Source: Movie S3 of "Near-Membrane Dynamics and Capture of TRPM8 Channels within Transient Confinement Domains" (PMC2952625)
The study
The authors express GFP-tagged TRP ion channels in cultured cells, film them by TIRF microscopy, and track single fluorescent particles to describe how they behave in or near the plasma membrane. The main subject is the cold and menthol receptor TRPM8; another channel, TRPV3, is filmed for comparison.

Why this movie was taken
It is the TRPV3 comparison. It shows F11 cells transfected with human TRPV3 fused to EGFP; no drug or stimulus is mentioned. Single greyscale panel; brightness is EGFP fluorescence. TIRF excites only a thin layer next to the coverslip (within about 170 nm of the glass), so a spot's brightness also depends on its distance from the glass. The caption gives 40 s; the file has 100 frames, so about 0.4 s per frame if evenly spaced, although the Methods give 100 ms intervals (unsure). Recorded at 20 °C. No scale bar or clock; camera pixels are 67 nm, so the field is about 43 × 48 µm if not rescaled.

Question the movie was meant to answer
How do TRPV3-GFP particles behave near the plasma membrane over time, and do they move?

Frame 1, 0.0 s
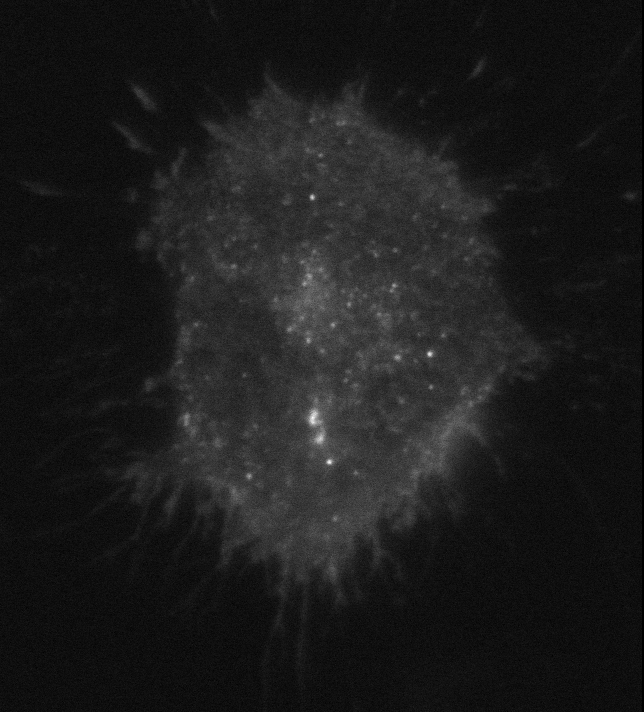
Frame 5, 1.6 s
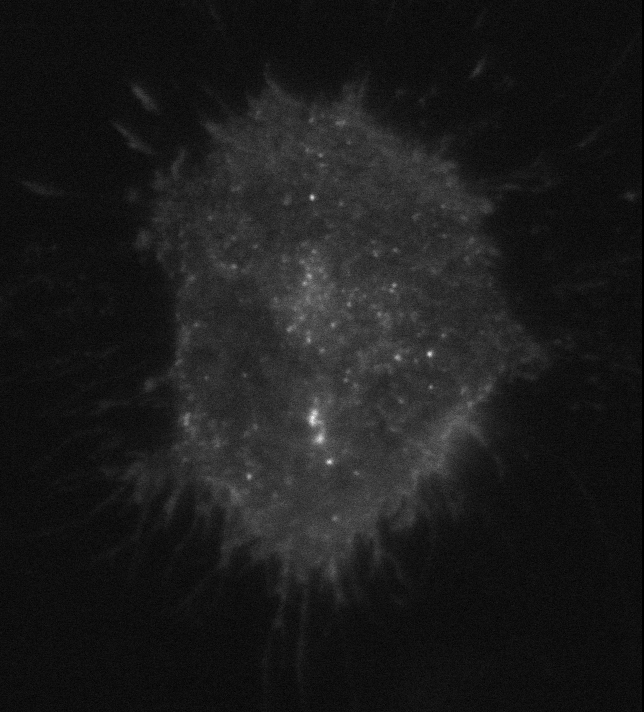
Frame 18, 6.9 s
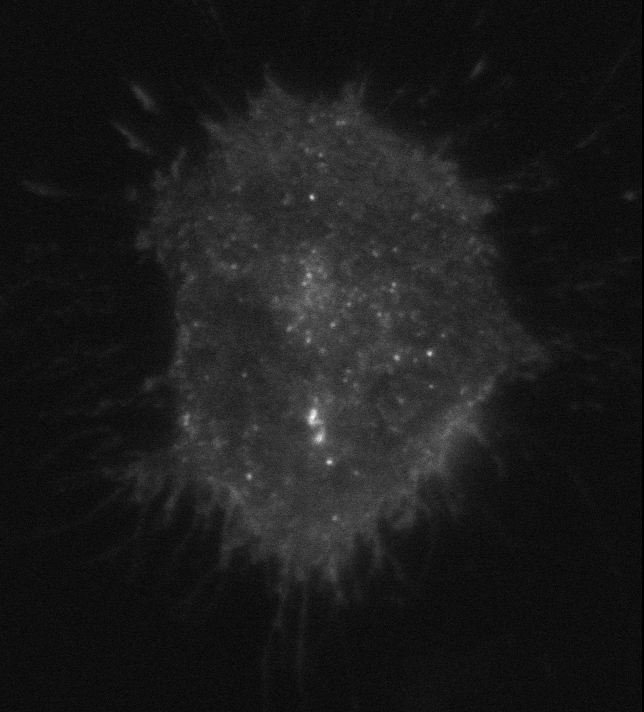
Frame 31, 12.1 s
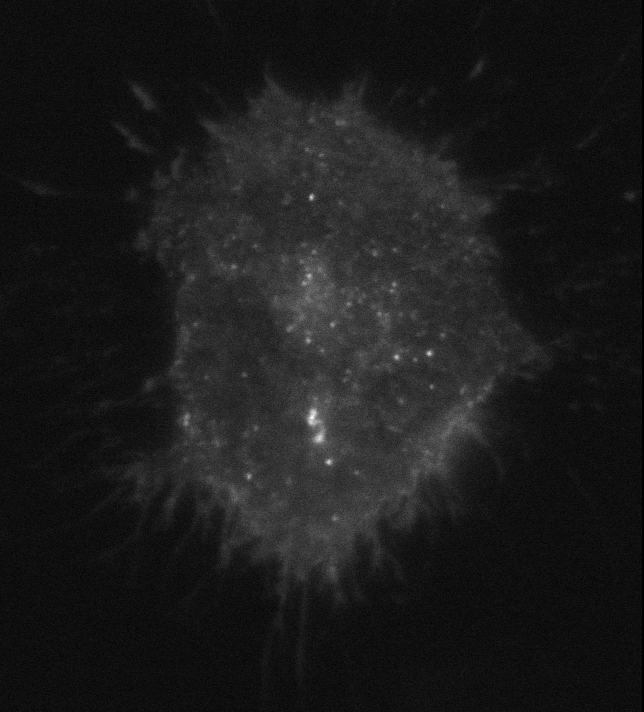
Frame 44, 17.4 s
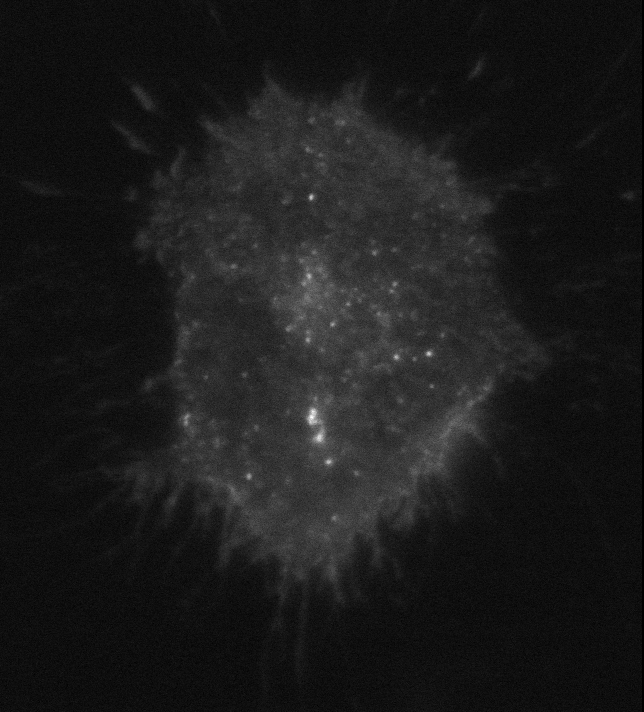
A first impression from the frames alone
TRPV3 puncta are almost all immobile for the whole record, in contrast to mobile TRPM8 particles. Seen: the recognisable puncta keep their relative positions throughout, and the notes put the median net shift below 0.1 µm after removing shared drift, with no directed run. Established: free membrane diffusion or motor transport would move particles by micrometres in this time. The notes report that about half or more of the trackable TRPM8 particles moved further in the same authors' movies. Inference: a stable tether (cortical actin or a scaffold) holds nearly the whole population. That makes mobility channel-specific or compartment-specific rather than a general effect of overexpression or of 20 °C. It is one unstimulated cell, and particles were chosen by brightness.

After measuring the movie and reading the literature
TRPV3 spots stay put while TRPM8 spots move
In the one cell filmed, 89 of 90 bright TRPV3 spots barely move while more than half of the TRPM8 spots in two companion films travel, as the authors already say; why TRPV3 stays still was never tested.

The cause of TRPV3 immobility was not tested here or in the paper: there is one TRPV3 cell, no perturbation, no organelle marker, and no film of both channels in one cell.

What is seen is solid. In that one cell, 89 of 90 tracked puncta stay within 0.25 µm, with a nearly flat mean square displacement. With the same tracker, 60% of 42 and 67% of 24 TRPM8 particles in the two companion films go further. The contrast holds in matched 8 s windows (0 of 92 against 18 of 36 and 9 of 15), at equal frame lag and among equally weak spots (0 of 48 against 8 of 16 and 9 of 13). Synthetic movers of typical brightness added to the TRPV3 film are found; dim ones are missed. The claim therefore covers typical and bright spots, not all TRPV3. Only about 4% of footprint light stands above local background in puncta, and the mobility of the diffuse remainder is unknown. So 'a tether holds nearly the whole population' goes too far. Nor is every TRPM8 particle mobile: a third or so are static here and in the paper.

None of the core observation is new. The authors state that TRPV3-EGFP particles are immobile, in contrast to TRPM8, cite this movie and suggest a PDZ scaffold. None of the six figures shows TRPV3.

My preferred explanation, at about 55%, is a difference of compartment. TRPM8 movers lie on bright membrane structure in both films (19 of 19 in S2, 14 of 15 in S1), but a polygonal ER-like network is clear only in S2, and pausing particles could inflate this test. The paper itself draws TRPM8 in vesicles. PMC4742910 identifies TRPM8 spots as microtubule-driven LAMP1/VAMP7 carriers that several other TRP channels do not share; its low scores for markers other than LAMP1 and Rab7 suggest the movers are carriers, not ER itself. TRPV1 and TRPV4 supply a precedent for static ~150 nm membrane domains.

Two rivals remain. A tether is possible, but pEGFP-N1 should cap a C-terminal PDZ motif (established knowledge; construct sequence not checked). The state of this one cell is also possible: glucose-free medium slowed TRPM8 vesicles in the authors' hands.

Decisive tests: TRPV3 and TRPM8 in two colours in one cell with ER, LAMP1 and clathrin markers; FRAP of diffuse TRPV3; an N-terminally tagged TRPV3; latrunculin and nocodazole.

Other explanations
1. PDZ scaffold (authors) or actin tether (first reader), about 15-20%, overlapping with static sites above. For: tight immobility in 89 of 90 tracks. Against: pEGFP-N1 puts EGFP on the C-terminus, which normally blocks a terminal PDZ ligand (established knowledge). Construct sequence not checked; no latrunculin or PDZ mutant. Not excluded.
2. State of this one cell (energy, health, overexpression aggregates), about 20%. For: n=1; the authors report that 2 h without glucose slows TRPM8 movement, so particle mobility depends on cell state; S3 has bright central clusters and no TRPM8 as internal control. Against: diffuse texture decorrelates to 0.77 at 80 frames, but focus or bleaching could do that, so it is weak.
3. Clathrin pits, caveolae or oligomers: a form of the best explanation, with a precedent in TRPV1/TRPV4 ~150 nm immobile domains.
4. Selection or tracking artefact: excluded for spots of median brightness, not for faint ones.
5. Frame-interval artefact: excluded by per-frame comparison.

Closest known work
Nearest: PMC2952625 (source, opened in full): same observation, same contrast, PDZ tether suggested; no TRPV3 numbers. Left as new: only the numbers and the point that EGFP should cap the PDZ motif.
PMC4742910 (opened, passages): TRPM8 spots are microtubule-driven LAMP1/VAMP7 carriers (0.58 µm/s), not shared by TRPV1, TRPV2, TRPM4 or TRPA1. Same idea of channel-specific carriers; TRPV3 not in the passages read.
PMC8395219 (opened, passages): TRPV1 and TRPV4 have immobile, medium and fast states, ~150 nm immobile domains. Different channels, and many move.
PMC4337616 (opened, passages): TRPV1 immobile to freely mobile in DRG, F11 and HEK cells. Different channel.
PMC13351909 (opened, word search only): TRPV3 localisation; no match for mobility, puncta, TIRF or PDZ.

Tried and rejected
Repeated frames: no sign. Drift: 0.09 µm, shared, removed. Saturation: negligible outside the central cluster. Faint mobile TRPV3 by median subtraction: one candidate inside the bright cluster, no separate particle in the raw frames, though sensitivity for faint spots is poor. The single wandering TRPV3 track (near row 394, column 460; net 0.34 µm in 40 s) creeps at the lower-right edge, probably edge movement (inference). Detection-strength difference between movies: matched, contrast remains. First network test counted fragments of one particle repeatedly; repeated with separate movers. Diffuse texture persistence cannot tell whether diffuse TRPV3 is mobile. Searches for TRPV3 mobility returned no tracking or FRAP study.

